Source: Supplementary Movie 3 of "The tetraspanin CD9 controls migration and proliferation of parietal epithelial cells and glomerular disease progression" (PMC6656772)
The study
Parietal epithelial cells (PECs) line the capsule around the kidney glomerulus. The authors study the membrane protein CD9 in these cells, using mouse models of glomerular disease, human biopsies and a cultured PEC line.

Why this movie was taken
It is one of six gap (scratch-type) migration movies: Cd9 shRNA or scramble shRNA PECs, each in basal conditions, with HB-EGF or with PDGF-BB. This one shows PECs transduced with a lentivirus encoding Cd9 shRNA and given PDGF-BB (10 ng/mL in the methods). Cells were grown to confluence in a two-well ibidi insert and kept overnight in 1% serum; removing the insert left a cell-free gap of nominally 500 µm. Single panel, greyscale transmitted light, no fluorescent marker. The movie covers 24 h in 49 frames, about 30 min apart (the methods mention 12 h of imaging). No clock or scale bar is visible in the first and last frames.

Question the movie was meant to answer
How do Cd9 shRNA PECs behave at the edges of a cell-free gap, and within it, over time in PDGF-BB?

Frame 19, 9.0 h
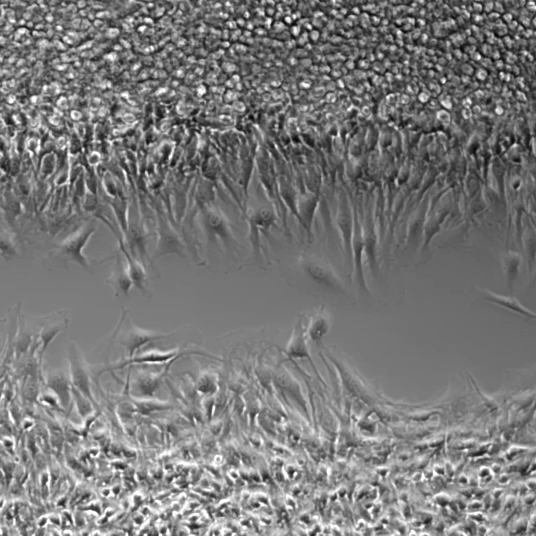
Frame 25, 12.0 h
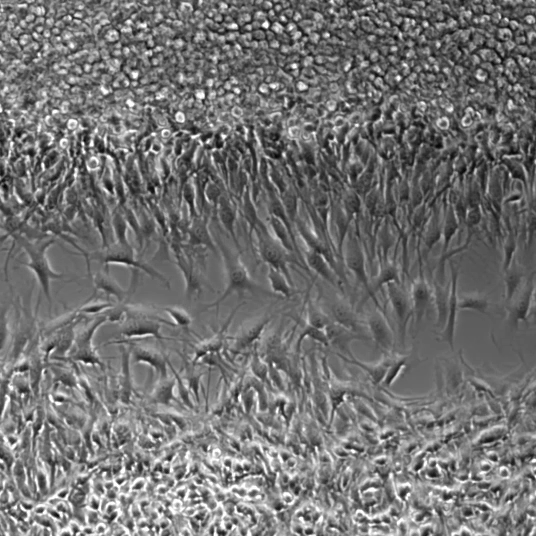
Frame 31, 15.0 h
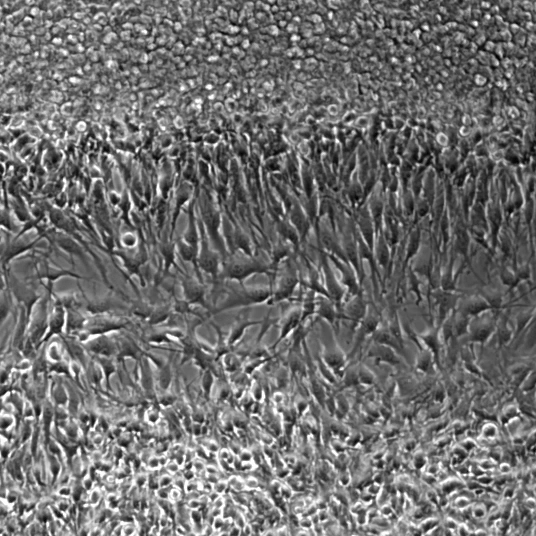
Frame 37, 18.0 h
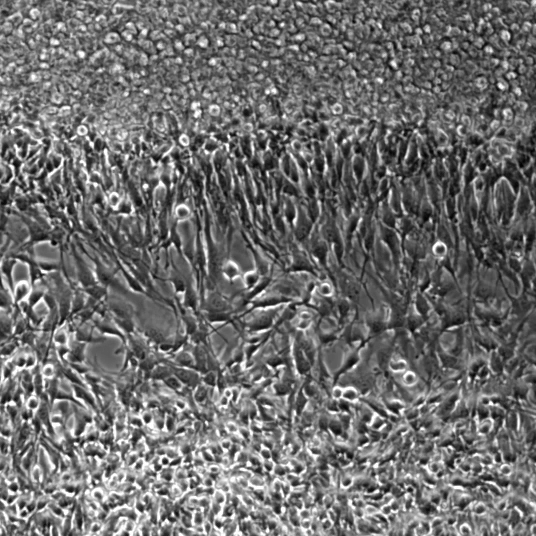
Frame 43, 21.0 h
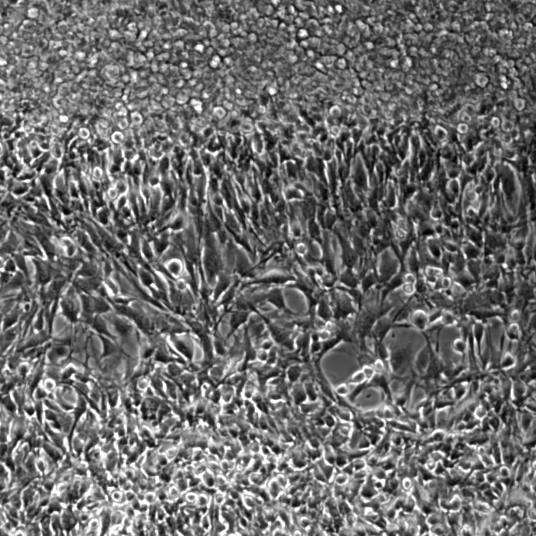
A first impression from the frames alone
Late holes reopen close to sites that were already mechanically unusual hours before. The layer does not seem to tear at random. Near the first site, the opposite sheet has a taut spindle along its edge at 7.5-9 h, a chain pulls across at 10.5 h, and a clearing opens and partly fills. A round hole then appears close by at 16-21 h. Near the second site, the concave margin stays pinned until about 13 h, the pocket closes last, and smooth-rimmed holes open nearby at 17.5-21.5 h. This suggests a lasting weak spot, such as immature adhesions, little matrix or a persistent tension line. Proximity is judged by eye. Last-closed regions are also the thinnest, so low density alone could explain the match.

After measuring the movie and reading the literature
Late holes are real, but no site memory shown
After CD9-depleted kidney capsule cells close a gap, a few small holes reopen for some hours in the thin middle of the new sheet, but with so few holes their positions along the gap cannot be told apart from chance.

What cannot be settled comes first. Whether a weak spot persists needs replicate fields and adhesion, matrix or tension measurements, and none exist here. The test I could run has few events and only weakly detected a planted link.

The holes themselves are seen. After Cd9 shRNA cells in PDGF-BB cover the gap, smooth-floored holes with bright rims open at about 16.5-20 h and refill by about 22 h. Of ten automatic detections, four are clear or probable holes by eye; three look like giant flat cells and three are unclear. Drift and repeated frames are excluded.

Their positions are less telling than they looked. The left hole traces back to within 8 px of earlier bare ground, but 80-96% of that band was equally near (within 20 px) to some clearing. On the right, the largest hole opens where the gap closed by 8.5-9.5 h, about 90 px from the last pocket. Only a smaller neighbour lies in late-closed ground, and its cells moved in from elsewhere.

Across all detections, reopenings favour late-closed ground in the gap as a whole (percentile 0.73-0.75), but not against places at the same distance across it (0.47-0.55, p 0.61 and 0.30). Nearness to earlier bare ground is not significant (p 0.46 and 0.09). In the basal Cd9 movie it is weakly significant (p 0.02-0.04) and in HB-EGF at one of two cut-offs, but those gaps never close, so lingering open areas may produce it.

Reopening occurs in all three Cd9 shRNA movies. In the three scramble movies no event passes the 0.18 cut-off, and seven loose-cut-off events in scramble basal look like flat cells. The middle of the gap holds fewer cell bodies in all three Cd9 movies (2.1-3.1 per 1000 px2 at 16.5 h) than in all three scramble movies (4.1-4.9), although parent sheets are alike (unvalidated count). With one movie per condition, genotype and cell cover cannot be separated.

A sparse, poorly adherent sheet is my best explanation, and the adhesion part is inferred from the paper's assays. Against it, neither texture nor cell-body density predicts where along the gap holes open, and in HB-EGF texture runs the wrong way. Cell rounding may trigger holes: rounded cells lie near all four clear ones, yet no more than chance by brightness.

The paper plots closure only to 12 h and I found no mention of reopening. Spontaneous holes under weak substrate coupling are known. What is left as new is small: an unreported reopening, with site memory unsupported.

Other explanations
1) Lasting local weak spot (the reader's view). For: site 1 and the small right hole are near earlier open ground; weak nearness in the other Cd9 movies. Against: largest hole in early-closed ground; row-matched tests null in PDGF; clearings were nearly everywhere in the band. Low power. The deciding tests (replicate fields, traction or laser cutting, paxillin and fibronectin staining) cannot be run here. About 10%.
2) Cell rounding or division opens the hole. For: by eye a rounded cell or pair lies in the 80-px crop around onset in 4 of 4 clear holes. Against: brightness within 25 px before onset is unexceptional against the same rows (those 4: 0.15, 0.90, 0.80, 0.51; all 6 tested 0.10-0.90); rounded cells are common. Needs tracking. About 20%, or as a contributing trigger.
3) Tearing at cell-orientation defects, as modelled for MDCK. Not measured; these cells are on stiff plastic, where that work sees no holes. About 5%.
4) Artefact or flat cells: explains 3 of 10 detections and perhaps 3 more, not the two largest smooth holes. About 5% for those.

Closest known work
Nearest opened: PMC13469578 (passages), a model of spontaneous holes in confluent monolayers, citing MDCK experiments with holes on soft but not stiff gels. Same: holes open without injury where substrate coupling is weaker. Differs: simulation and MDCK; no wound, CD9 or site memory. PMC13290391 (opened, searched for hole/gap/tear/rupture): HB-EGF and traction in sheet migration; no reopening passage found. Abstracts only: PMC11525174 (rupture of stretched monolayers), PMC8784505 (JAM-A, CD9, CD151 in collective migration), PMC3797697 (CD9 and keratinocyte migration); no holes after CD9 loss described there. Left as new: only the unreported late reopening in Cd9 shRNA PEC movies.

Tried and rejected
Fixed texture threshold (replaced). Stage drift. Late closure as predictor: vanishes row-matched. Texture as density: null or reversed row-matched. Cell-body density: low in the whole gap only, null row-matched. Rounded-cell brightness: null, though rounded cells are seen by eye at 4 of 4 clear holes. Earlier bare ground: not significant in PDGF, weak control.

